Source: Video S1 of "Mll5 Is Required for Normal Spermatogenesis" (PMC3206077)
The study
The authors use mice carrying a loss-of-function allele of Mll5 (Mll5 tm1Apa), a gene of the Mll family of SET domain proteins, and examine sperm production, sperm structure, sperm function and testis gene expression in homozygous mutant (-/-) and wild-type (+/+) males.

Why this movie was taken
It is part of the functional tests of sperm. Epididymides and vasa deferentia were dissected into DMEM and kept at 37 °C and 5% CO2 for 30 min to let the sperm capacitate; an aliquot was then filmed by time-lapse microscopy on a Zeiss Colibri AxioObserver.Z1. The caption says both +/+ and -/- sperm are shown. The images are greyscale transmitted light; no fluorescent marker is described. The file opens on a blue title card that appears to read 'Time ... images of MLL5 ...'; the last frame is a single full-field view. The order of the genotypes is not known from these frames, so any labels in the movie should be followed. Frame interval and scale are not given.

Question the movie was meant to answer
How do sperm from Mll5 +/+ and Mll5 -/- males move after capacitation, and does their movement differ?

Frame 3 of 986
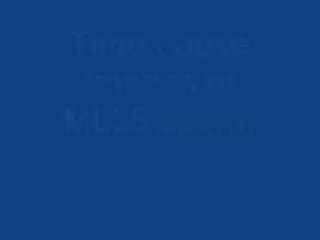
The system is the mature mouse sperm cell, a motor that carries a packed haploid genome. Its hook-shaped head holds the DNA and the acrosome, mitochondria wrap the midpiece, and dynein arms slide the microtubule doublets of the axoneme to bend the tail. Outer dense fibres and a fibrous sheath stiffen that tail and help shape its wave. From other work, sperm released from the epididymis start beating as bicarbonate and calcium raise cAMP and activate PKA. Capacitation then lets some of them hyperactivate, with deep, asymmetric bends driven largely by calcium entry through CatSper channels.

Sperm chromatin is compacted and almost silent, so MLL5 loss probably acts earlier, by altering gene expression in the testis while the head and tail are being built. Swimming therefore tests how well that assembly went, along with maturation in the epididymis and the response to capacitation. Poor movement alone could not tell these apart.

No sperm are in view yet: the frame is a faint title card, apparently reading "Time lapse images of MLL5 sperm", with no genotype label. By the protocol, the cells have had 30 minutes at 37 °C to capacitate, but their motility in either genotype is still unknown.

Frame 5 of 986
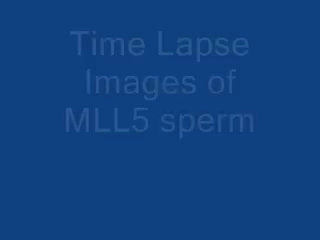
The sperm are still out of view, so this interval says nothing about how either genotype swims. The title now reads clearly as "Time Lapse Images of MLL5 sperm", which confirms the earlier tentative reading, but it names only the gene and does not say whether +/+ or -/- cells come first.

When cells appear, two properties should be judged separately. One is whether the axoneme beats at all, which depends on dynein, ATP supply and cAMP signalling. The other is whether that beat moves the cell forward, which also depends on how the bend travels along the tail and on how straight the midpiece and head–tail junction are. A mutant tail that beats but makes little headway would probably point to faulty tail structure or waveform control, whereas a still tail would fit failed motor activation, energy shortage or cell death.

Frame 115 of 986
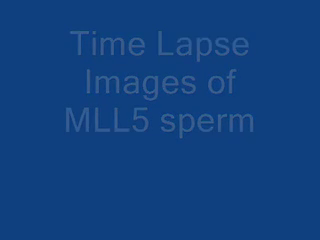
The sperm have still not come into view: through this interval only the title card appears and fades out again, so neither genotype's motility has been tested yet. The full title names MLL5 sperm without giving a genotype, so the first cells to appear should not be assumed to be wild type.

One caution applies once they do. A mouse sperm flagellum typically beats several times a second, so how well its wave can be read depends on the frame interval, which is not stated. If the time-lapse sampling is slow, successive frames would catch the tail at unrelated points in its cycle. Net displacement of the head would then be the safer measure of swimming, while beat frequency and hyperactivated bending could be misjudged.

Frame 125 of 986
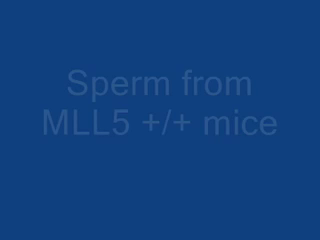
Wild-type sperm, from males with two working copies of Mll5, come first: a new card reads "Sperm from MLL5 +/+ mice". This settles the genotype order left open earlier, although no cell is in view yet and nothing about motility has been shown.

These +/+ cells set the baseline for the whole preparation. Their tails were built with MLL5 present in the testis, so their swimming will show what dissection, the DMEM medium and 30 minutes of incubation allow a normal sperm to do. Even a healthy mouse sample usually contains some still or damaged cells, so the useful comparison will be the share of cells that move and how far they travel, not one striking swimmer. If many wild-type sperm turn out to be sluggish, the handling or medium would be suspect, and a similar defect in -/- sperm could not be put down to loss of MLL5.

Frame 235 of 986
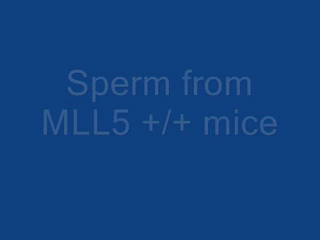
The wild-type sperm have not yet appeared: the "+/+" card comes up fully and then fades, so this interval adds nothing about motility beyond making the genotype label certain.

When these +/+ cells do appear, how they move will carry information about their signalling state. Freshly activated mouse sperm usually swim with a shallow, nearly symmetric tail wave and make steady progress. Hyperactivated sperm, in other studies, whip the tail into deep one-sided bends and often turn or thrash with less net progress in thin medium. A wild-type cell that covers little ground could therefore be either failing or highly activated, and only the vigour of its tail would separate the two. Thirty minutes is also short for mouse capacitation, which commonly takes about an hour or more, so probably only some cells will be hyperactivated.

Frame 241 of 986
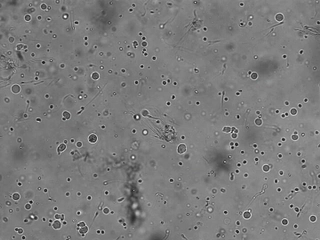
Wild-type sperm are now in view, mixed with many other cells, as expected when epididymis and vas are cut open. Individual sperm show a small dark head trailing a thin tail, some nearly straight and others curved. Others cluster with their tails fanning back from a granular clump of heads. They could be held on tissue debris, or they could be a swimming group: house mouse sperm released from the epididymis form groups of three to 30 cells joined at heads and flagella, and those groups do swim (PMC1764683).

The many small round bodies are probably red blood cells from cut vessels, perhaps with some shed cytoplasmic droplets. The larger spheres could be epithelial cells, leukocytes or immature germ cells. None of these should swim, so they can serve as markers of fluid drift: a sperm is propelling itself only if it moves relative to them.

One still view cannot show motility. A bent tail could be mid-beat or simply fixed in that shape, so the +/+ baseline awaits the following frames.

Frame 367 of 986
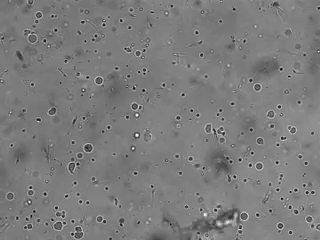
Wild-type sperm are swimming. Individual sperm occupy different places and orientations at each moment, while the round cells show no common drift, so their axonemes are generating propulsive waves, powered by ATP-fuelled dynein. Single cells move too far between views to be linked safely, so this gives a working +/+ baseline but no motile fraction.

The large clump beside the centre can be followed. It moves right and then up and out of the right side of the field in the first half of the interval, covering more than three visible sperm lengths with its joined heads leading and tails trailing. On the way it runs into a group of round cells and breaks up their arrangement, a direct sign of the force its tails exert. Roughly aligned tails can therefore carry a whole group, but joining need not make it faster: house mouse groups swam more slowly than single sperm in one study (PMC1764683).

The large debris mass swings through about a quarter turn and back repeatedly. Attached or passing sperm are probably pushing it, though local currents could contribute. Tail waveform is not resolved well enough to identify hyperactivation.

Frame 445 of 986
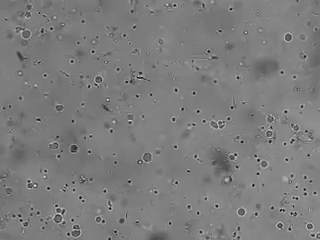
Wild-type sperm keep swimming, and at least three groups now cross the field heads first. A small bundle leaves a cluster of round cells right of centre and runs up and to the left for nearly two sperm lengths, until it meets three small round cells. A broader group with splayed tails emerges beside the blurred mass and heads left; it can be followed through successive views to a tight bundle with converging heads, so it is one travelling group. A third enters from the top and dives about two and a half sperm lengths down through the right side in roughly half the time the first one took.

Nearby passive cells register these forces. The round-cell cluster turns while the first bundle works beside it and then settles. A large round cell in the path of the diving group is gone from its place, or from focus, once the group has passed. There is still no common drift, which favours local pushing. The debris mass leaves, briefly re-enters at the lower edge, then disappears.

The groups differ in speed although they share one medium, so joining alone does not set the pace. Individual beats, and hence hyperactivation, remain unresolved.

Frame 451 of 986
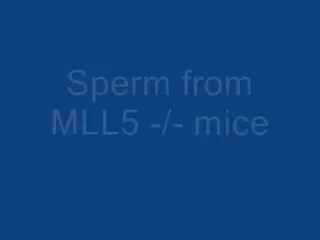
The wild-type sequence has ended and the comparison turns to sperm from Mll5 -/- males, named on the new card; no mutant cell is in view yet, so nothing is known of their swimming. The +/+ sperm were still spread among the passive round cells when last seen, and their sustained movement shows that this medium and incubation can support motility.

In -/- males, every germ cell lacks functional MLL5, and so probably do the Sertoli cells that nurse spermatids and the epididymal lining that matures sperm, if the allele is inactive throughout the body. A swimming defect could therefore arise in the sperm's own assembly or in its surroundings.

The useful signs will be whether mutant sperm change position relative to passive cells, whether they form travelling groups, and whether neighbouring cells are still stirred. Sperm number should be judged separately, because fewer cells would also mean less stirring even if each swam normally.

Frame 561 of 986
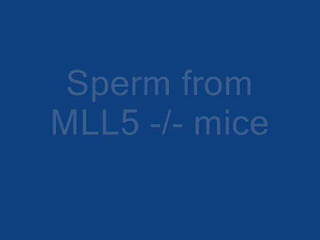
The mutant sperm have not come into view: the "-/-" card appears fully and then fades, so this interval makes the genotype certain but says nothing about how these cells swim.

The homozygous genotype matters for reading what follows. Developing spermatids stay joined by cytoplasmic bridges and share many transcripts and proteins, so in a heterozygous male, spermatids carrying the mutant allele could be supplied by their neighbours. In a -/- male, no connected cell has a working copy to share. Any -/- sperm that still swim would therefore show that a beating axoneme can be built without normal MLL5 function, unless the allele leaves some activity. If swimmers and still cells appear together, the loss probably makes sperm assembly or maturation less reliable without blocking it outright.

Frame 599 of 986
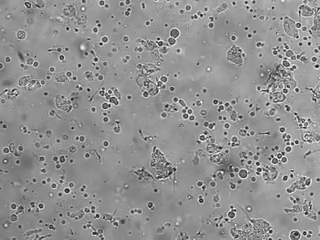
Mll5 -/- sperm are now in view, and at least two of them swim. Left of centre, a dark-headed sperm moves in small, consistent steps up and to the right for about one visible sperm length, until it reaches a granular cell. Below it, a second sperm first lies still, then bends sharply, sets off and advances about half a length to a single round cell. The settled round cells around both hold their places, and bodies floating out of focus creep only slowly, so these axonemes are propelling their cells: dynein and ATP supply work without normal MLL5.

Other motors yield no travel. Among the round cells below the large debris mass on the right, a short, dark-headed sperm goes from extended to bent and back yet stays beside the same neighbours. Tails at the edge of the debris also swing while the mass stays put, as tethered, beating sperm would.

Several other sperm barely change, and no group travels heads first as in +/+. The preparation is also more crowded with cells and debris, which gives sperm more to stick to, so a stationary sperm is not proof of a weak motor.

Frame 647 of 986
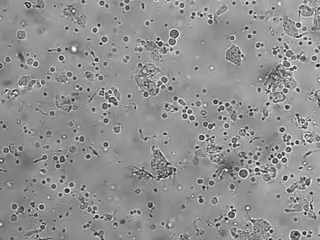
Mll5 -/- sperm vary in how much travel they get from a working motor. The dark-headed sperm that reached the granular cell pauses beside it with its tail trailing behind, then moves off again, up and to the right, by more than half its visible length. The stop and restart at a neighbour's edge suggest brief sticking, not a motor that failed and recovered. The sperm that swam to the single round cell now stays beside it, lying against it at nearly the same angle.

The short, dark-headed cell on the right swings to new angles, shifts about the length of its dark front part toward a small group of round cells, wriggles beside them and ends not far from where it began. Its neighbours hold still, so drift or passive tilting is a weak explanation, and the axoneme is probably bending actively. Because the cell also shifts sideways, firm attachment at one point is less likely to be all that holds it back.

Other sperm keep the same place and shape, as dead or unactivated cells would. The mixture argues against a uniform failure of dynein or ATP supply, but cannot separate faulty waveform, poor activation and contact with neighbours.

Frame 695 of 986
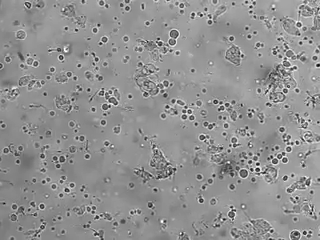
Mll5 -/- sperm continue to bend and turn, with most of that effort now lost on the spot. The sperm that earlier swam up to a single round cell pivots around it, its body swinging from one side to an upright angle, so its arrival has turned into capture. Another beside a granular cell re-angles and changes curvature without leaving. A long, fine tail reaches out from the triangular debris and is then no longer seen, while the debris stays put. These axonemes probably still bend under dynein, though other sperm hold the same place and shape throughout.

The short, dark-headed cell fades and foreshortens beside its usual neighbours, probably tilting out of the focal plane. That leaves its final motion uncertain.

A clump with spoke-like processes, probably sperm tails, sharpens at the right edge. It was already there when this field opened and has only blurred and re-angled since, so it has not travelled in. Tails pointing in many directions would largely cancel their thrust, unlike the aligned +/+ bundles, so mutant sperm may clump without gaining much speed.

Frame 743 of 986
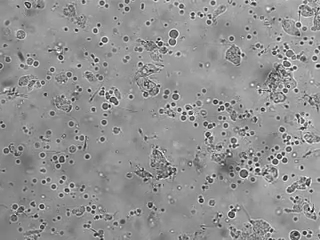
An Mll5 -/- sperm swims freely across open medium. It comes into focus above a granular cell left of centre, passes beside it, and moves steadily downward for more than one visible sperm length toward the triangular debris, where it fades. The settled round cells along its path barely shift, and floating bodies nearby move far more slowly, so this is self-propulsion at a pace near that of the slower +/+ bundle, if both genotypes were filmed and played at the same rate.

Another sperm spends its force on turning. Beside the large granular cell clump near the centre, a slender body lengthens as it tilts into the focal plane, swings through upright to the opposite slant, and ends indistinct at the clump's edge. Active bending is the likely cause, though slow tumbling could look similar.

Early in the interval a few round cells beside that clump moved away from it and then settled, while most others stayed put. That suggests a brief local push, perhaps from a tail or a shifting contact.

The radiating clump at the right edge changes shape without travelling. The contrast with +/+ therefore lies less in whether a mutant sperm can swim than in how few do so and in the absence of travelling groups.

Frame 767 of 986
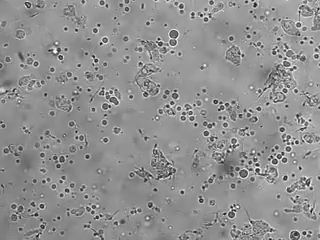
An Mll5 -/- sperm at the large debris mass on the right looks tethered and still beating: it swings but cannot leave. A slender process at the mass's lower-left edge, probably a sperm or a small bundle, points sideways, then turns downward and ends as a long, straight taper, while the mass and nearby round cells hold still. This swing repeats earlier ones. Ever since the field opened, processes at this spot have gone back and forth between sideways and downward, so passive flow or a single slip is an unlikely cause and repeated active bending the better one. More than one sperm may share the attachment, and the view is too coarse to give a beat frequency.

This supports the earlier caution about attachment: for this sperm, lack of travel cannot be read as a weak motor. Unattached sperm are the fair test, and none clearly crosses the field in this short interval. The radiating clump at the right edge extends its processes more distinctly but stays in place, as expected if its tails pull in different directions.

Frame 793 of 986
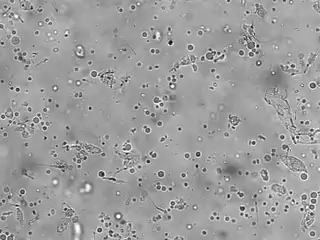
The view moves to a second group of cells, probably still Mll5 -/- sperm because no new genotype card appears. The wholesale change of neighbours is a change of field, not migration or flow. Just before the switch, the tapered process at the debris mass kept pointing downward and lengthened, as its tail came further into focus or slid partly free.

In the new field a sperm below centre is already swimming. It advances head first, down and to the right, by almost half its visible length, with its tail streaming behind in a long, shallow curve, and reaches a small group of round cells. Those cells hold their places, so its axoneme is driving it. Fine tails sharpen after the switch, but the head's steady displacement does not depend on that.

A slender body tethered to, or lying against, a round cell left of centre, probably sperm, keeps nearly the same angle and shape throughout, as an unactivated, dead or stuck cell would. No aligned group travels. Mutant motors thus produce both effective forward swimming and no visible motion within the same field.

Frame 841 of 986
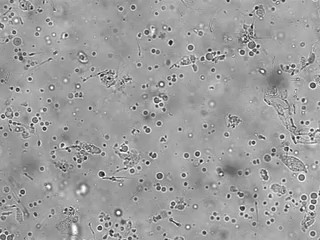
The Mll5 -/- sperm below centre keeps swimming and is then stopped. Head first, it slips past the small round cells and advances by a further two-thirds of its visible length, its tail drawn out behind. It then drops back a little and stays there, changing only its angle and apparent length, with its rear lying against a round cell. Self-propulsion is clear, since the round cells barely move. The backward slip after full extension suggests that its tail caught on that cell, so the stall may reflect tethering, not lost thrust.

The slender body at the round cell left of centre opens into a fork, while its end at that cell stays put. It is therefore probably two or more sperm stuck together, with tails spreading apart. Higher up, a thin sperm turns from oblique to nearly upright and shifts only slightly.

In contrast, an upright sperm toward the lower right keeps its place and shape throughout, as a dead, unactivated or stuck cell would. This mixture fits unreliable motility, made worse by sticking, better than complete axonemal failure.

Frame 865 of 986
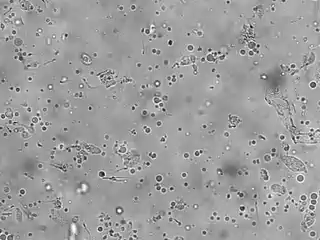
Some Mll5 -/- sperm clumps still exert force, but it mainly turns and reshapes them. To the left of the forked body, a compact granular clump draws out into slender, splayed processes, probably sperm tails, and then tilts flatter without leaving its place. Below it, another clump loses its compact outline, blurs and shifts about its own width up and to the left, ending with processes pointing outward. A floating body beside it does not move with it and most round cells hold still, so flow is unlikely. Attached, beating tails could roll and drag such clumps, although slow tumbling through focus would look similar.

The forked sperm stay anchored at their round cell, with only slight changes in tail spread. The sperm that swam in below centre stays where it stopped, still re-angling. The upright sperm at lower right is unchanged. Near the upper centre, a sperm comes into focus and turns down toward the gap between two cell clusters. Fine tails fade late as image detail softens, so their loss does not show that beating stopped. No aligned group travels as in +/+.

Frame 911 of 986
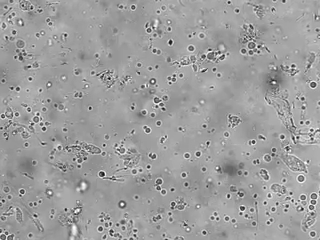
One Mll5 -/- sperm pushes its way through a narrow gap. It enters from above between the two upper-centre cell clusters and works downward by about half its visible length, its dark head turning from side to side at almost every view, until it emerges below them. The clusters are scarcely displaced. Such repeated, alternating turns with steady progress are what an actively beating tail produces, and a drifting or tumbling cell would be unlikely to keep to the gap. Contact with both clusters probably slows it.

The lower-left clump, which earlier moved up and to the left, returns rightward by roughly its own width or more, changes outline, then stalls beside a blurred bright body. Floating bodies next to it move much less over this time, so unsteady pulling by attached tails remains the better explanation. Higher up, though, an oval cell drifts rightward before leaving focus, so slow local currents exist.

At the left, another sperm shows its small head at the end of a tail leading back to a cell cluster and holds that pose, probably tethered. The sperm stopped below centre shifts slightly right. The forked group stays anchored and the upright sperm at lower right remains still. Motor output is thus effective in one cell and absent or blocked in its neighbours.

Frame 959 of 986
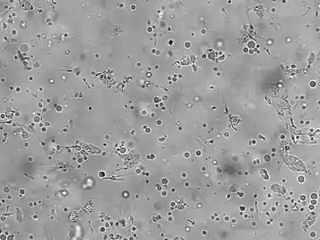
Two Mll5 -/- sperm now make clear headway. The first is the one that squeezed between the upper-centre cell clusters. Freed from them, it swims down and to the right for a little more than one visible sperm length, tail trailing, until its head meets a compact granular clump. Its head swings alternately to either side on the way, so broad tail bends are being converted into forward movement. Late in the interval a second, dark-headed sperm appears to its left and moves rightward toward it in steady steps. Settled round cells barely move, and floating bodies creep far more slowly than either sperm, so both are self-propelled.

Other changes are less certain. The lower-left clump extends up and to the right, sends out and redraws processes, and ends as two connected lobes. Bright floating bodies beside it drift the same way over the same time, so slow current probably contributes. The clump left of the forked sperm swings its fine tails from oblique to nearly horizontal; beating or passive rolling could do this.

The forked sperm stay anchored, and the upright sperm at lower right is unchanged. The range from steady swimming to stillness fits variable motor output and variable sticking, not a uniformly dead axoneme.

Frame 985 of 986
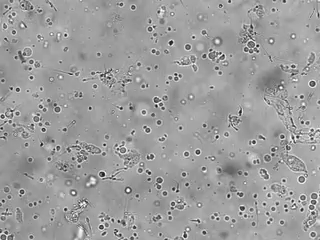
Mll5 -/- sperm end the movie with one swimmer moving freely and most others held in place. The dark-headed sperm approaching from the left runs on past the compact clump and is next seen beyond it, probably the same cell, having covered well over one visible sperm length since it appeared. The sperm that reached that clump first goes no farther: its tail curves and straightens, then its body turns across the top and ends upright on the clump's other shoulder. It has probably stuck by its head and pivoted. Two sperm with working motors thus end differently according to what they touch.

Below centre, a short sperm changes slant repeatedly yet stays among the same round cells, probably beating against a hold. The forked sperm re-angle one tail while anchored, and the upright sperm at lower right is still unchanged. The lower-left clump blurs, then regains its two lobes, so it probably rolls through focus.

Overall, some axonemes built without normal MLL5 drive sustained forward swimming, but the -/- fields contain few such cells and no travelling bundles like those in +/+. Sticking, waveform faults and poor activation remain unseparated, and the movie gives no calibrated speeds or motile fractions.

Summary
A mouse sperm swims when ATP-fuelled dynein bends its axoneme and the stiffened tail turns those bends into thrust. Frames 3–235 are mostly titles, naming +/+ sperm first (125).

From frame 241, wild-type sperm lie among round cells, probably mostly red blood cells, which serve as passive drift markers. By 367–445, individual sperm change places too fast to link safely, several groups travel heads first for about two to more than three visible sperm lengths, and the cells they meet are pushed about.

The -/- card appears at 451. In the first mutant field (567–775), a few single sperm swim about one sperm length (599, 743), while others bend in place, are tethered to debris and swing repeatedly (767), or hold still. In a second field, probably also -/- (from 777), a sperm swims in head first and is caught (793–841), another pushes between two cell clusters and swims on to a granular clump (865–959), and a third runs past that clump (959–985). Mutant motors therefore can drive sustained swimming, but few cells do so and many end up stuck. Times are frame numbers because the interval is not given.

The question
The movie answers partly. Wild-type sperm move through the field singly and in heads-first groups (241–445). Most visible Mll5 -/- sperm bend in place or stay still, but several single sperm swim forward for about one sperm length or more, and no travelling group is seen (567–985). If both genotypes were filmed and played at the same rate, the mutant swimmers overlap the slowest +/+ group in pace (1.2 pixels per frame; mutant swimmers about 1–2.5), while the other +/+ groups reach about 2.3–3.6. Settled round cells are displaced about three times as far in +/+ over equal numbers of frames, consistent with more stirring.

That measure is not a motility score: the -/- fields are more crowded, which itself restrains cells. Interval and scale are unstated, so there are no calibrated speeds, motile fractions or beat frequencies, and hyperactivation cannot be established. Debris and sticking hold back some mutant sperm, so a motor, waveform or activation fault cannot be separated from attachment.

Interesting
1. Wild-type groups travel heads first (367, 445), whereas -/- clumps radiate and mostly stay put (695–985). House mouse sperm groups are known, joined at heads and flagella, and swam more slowly than single sperm in one study (PMC1764683), so losing groups would not by itself explain poor progress. Loss of MLL5 might alter head adhesion or tail alignment, or sperm may simply be too few. Confidence is low to moderate. Counting groups at matched sperm number, and mixing differently labelled +/+ and -/- sperm, would test this.

2. The -/- fields hold more round cells, large granular cells and clumps than the +/+ field (compare 241 with 599 and 793). These could be shed immature germ cells, leukocytes or epithelium, or simply rougher dissection. The difference is clear in these fields, but its cause is uncertain. Blinded counts with germ-cell, leukocyte and epithelial markers across several males would test it.

3. Mutant swimmers repeatedly stop on contact: at a round cell (601–695), beside another (825–841) and at a granular clump (959–985). Part of the apparent motility defect may therefore be capture, whether by a stickier sperm surface or by a dirtier sample. Confidence that capture occurs is moderate to high, and low that it is caused by MLL5 loss. High-speed imaging of washed, unattached sperm with viability dye, then ATP and cAMP stimulation and electron microscopy, would separate motor faults from sticking.

